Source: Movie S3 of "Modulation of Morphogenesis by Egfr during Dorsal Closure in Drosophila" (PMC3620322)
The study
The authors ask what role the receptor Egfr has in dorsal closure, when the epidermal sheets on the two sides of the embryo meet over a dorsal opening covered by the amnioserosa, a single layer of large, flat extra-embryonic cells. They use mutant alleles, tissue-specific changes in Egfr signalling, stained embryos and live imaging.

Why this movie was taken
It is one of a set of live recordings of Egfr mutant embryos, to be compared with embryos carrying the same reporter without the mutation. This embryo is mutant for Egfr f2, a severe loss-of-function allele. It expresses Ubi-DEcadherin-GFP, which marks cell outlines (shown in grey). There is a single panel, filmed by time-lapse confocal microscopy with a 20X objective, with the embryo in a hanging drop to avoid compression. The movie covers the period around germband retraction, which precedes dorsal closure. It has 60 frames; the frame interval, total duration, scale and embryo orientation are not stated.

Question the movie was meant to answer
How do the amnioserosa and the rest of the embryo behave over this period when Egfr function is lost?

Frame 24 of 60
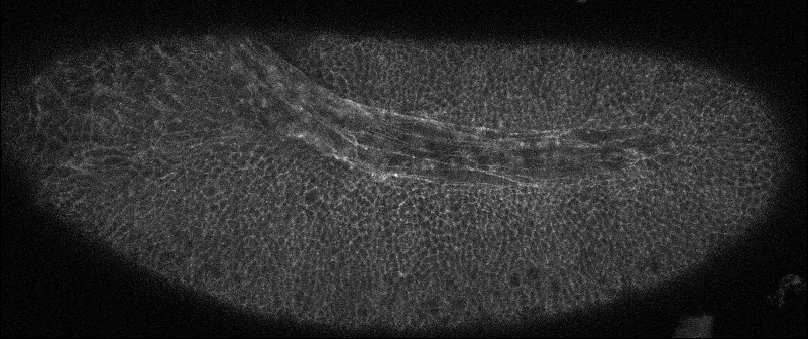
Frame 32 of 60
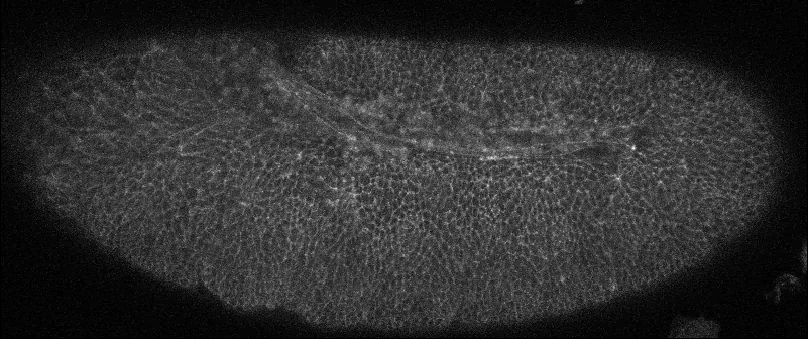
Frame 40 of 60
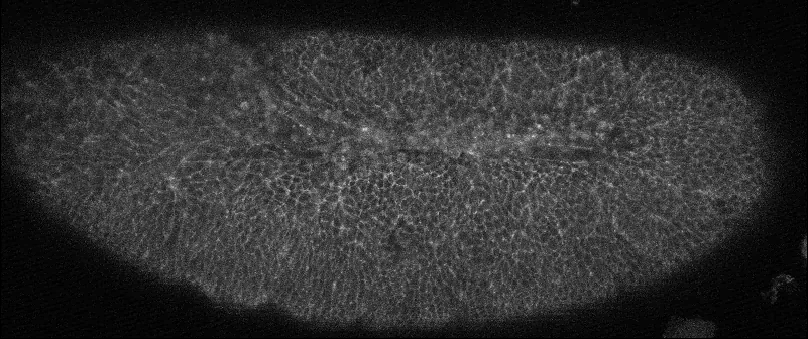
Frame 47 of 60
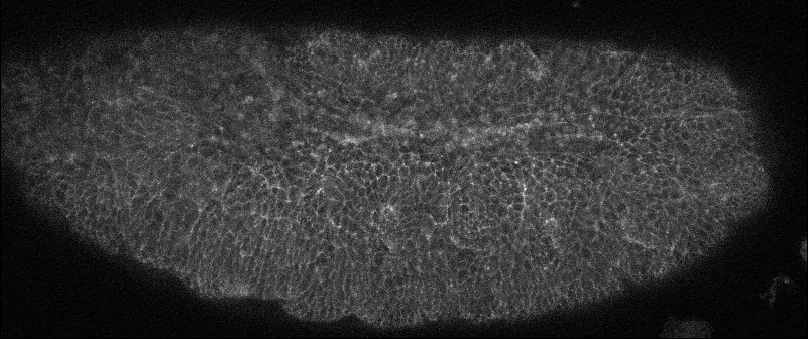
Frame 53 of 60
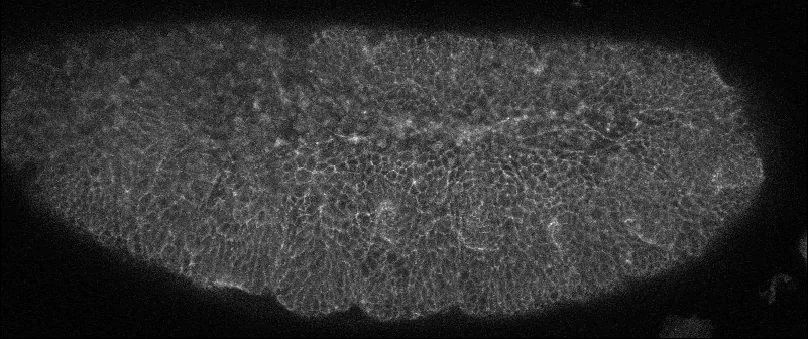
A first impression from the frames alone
Amnioserosa order is lost unevenly, anterior and dorsal-arm side first, with survivors at the posterior tip. Seen: anterior strips and dorsal-arm junctions are replaced by patches and haze in frames 27-34, while flank-side strands last to about 36 and a few long junctions near the posterior turn are still present after frame 47. Known: premature amnioserosa death and failed retraction occur in hindsight and Egfr mutants. Inference: a uniform survival defect need not produce a gradient. Local survival signals, differences in load between the anterior stretch and the turn, or loss spreading from cell to cell could produce it. Rolling and depth complicate the dorsal side most.

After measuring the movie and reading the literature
Dying amnioserosa breaks up in patches, not front-to-back
In one Egfr mutant fly embryo the thin covering tissue called the amnioserosa falls apart unevenly, with edge strands next to the folded-over body lost before inner ones in its middle stretch, but there is no front-to-back order and no other movie repeats it by measurement.

Two tests came out against the wider claim. First, the strands of this Egfr f2 embryo's amnioserosa are not lost from head to tail: density first halves at frames 26, 36, 29, 35, 33 and 27 in six segments, head to tail. Second, the order across the strip does not repeat by measurement in the only comparable mutant, Movie S4, where my edge-following did not separate strands from background. A z-stack and a death marker, which the claim also needs, do not exist here.

What is seen, in one embryo, is uneven loss. In the middle of the strip, after correcting for tissue movement, the quarter next to the dorsal arm falls from 50% to 0% of columns between frames 28 and 29. The flank quarter dips to 9% at 28, recovers to 43% at 30 and fades by 35; inner strands last to about 39. The neighbouring epidermis stays sharp, so this is unlikely to be simple defocus. Nearer the head, both edges drop between frames 23 and 28 and strands between them last to about 41. This overturns my first impression there, from uncorrected positions, that the head side goes first. A few smooth flat cells near the posterior turn are visible to frame 60, but a size measure separates them at frame 60 and not at 40, 44, 48 or 52.

Imaging contributes. The flank half lost its strands in frames 20-23 and regained them at 24, with the tissue jumping 13-15 px. The anterior losses fall in this window.

By eye, S4 shows the opposite side order: the head-facing side is replaced by rounded cells by about frame 17 and a germband-side strand persists to about 27-29. Wild-type S2 keeps a coherent sheet.

The paper reports early degradation and caspase activity, but not the order. Its one mutant caspase panel looks widespread by eye, which favours general death followed by patchy break-up. Against that, Fig. 1K shows wild-type phospho-MAPK strong in the centre of the tissue and weak at its periphery, which would fit edges failing first, though at a later stage. Cause is untested.

Leftover amnioserosa is known in hindsight mutants and uneven break-up in crumbs mutants. What is left as new is a local order in one embryo. Several mutants in z-stacks with a caspase reporter would be needed.

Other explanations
1. Imaging contribution as main cause of the apparent order (about 25%). For: lines lost at 20-23 return at 24; both anterior margins drop across that same 23-28 window; -13 to -15 px jump. Against: arm-side mid-strip loss survives registration and adjacent epidermis stays sharp.
2. Regional survival signal (about 15%). For: in wild type, Fig. 1K shows phospho-MAPK strong in the AS centre and weak at its periphery, which matches margins lost before inner strands in S3; EGFR ligands pattern survival in epidermis; flat cells at the posterior turn. Against: that stain is at dorsal closure and in wild type, S4's germband-side margin lasts longest by eye, and the mutant Apoliner panel looks widespread.
3. Mechanical or attachment failure at margins (about 5% as sole cause): fits margins first; no force data.
4. Cell-to-cell spread (about 5%): separate early losses at x 230-310, 390-470 and 630-690 (frames 26-29) do not suggest one front.
My earlier head-epidermis explanation is withdrawn for S3, as head-side-first failed there.

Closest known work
Nearest: PMC3620322 (source, passages opened): same disintegration in the same movie; only the spatial order is left as new, and that is one embryo.
PMC6945037 (passages opened), hindsight mutants, same reporter: premature AS degeneration, failed fold over the tail, corpses, strong U-shaped phenotype with a small AS remnant in 72.4% (n=58), rescued by p35 and Egfr-pathway activation. Differs: gene; no order in passages read.
PMC4718732 (passages opened), crumbs FERM-motif mutant: AS fragments during retraction; apoptotic cells detach or sit at the posterior edge of the remaining AS. Differs: adhesion defect, death noted posteriorly.
PMC6231689 (passages opened): limiting EGFR ligands pattern epidermal apoptosis, hid rises ubiquitously in EGFR mutants. Differs: epidermis.
PMC9574642 (passages opened): nothing on order. PMC3336078 not open.

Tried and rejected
Axial gradient: rejected. 'Head side first' in S3's anterior stretch: rejected on registration (against). General 'dorsal-arm side first': holds only in S3 mid-strip. Fixed y bands in a check: confounded by a -15 px jump, replaced by a check. S4 edge-following: non-discriminating. Dark-patch count for posterior survivors: separable at frame 60 but not at 40, 44, 48 or 52. Bleaching, saturation, repeated frames as sole cause: rejected. S5 as replicate: rejected. A check failed on a module.

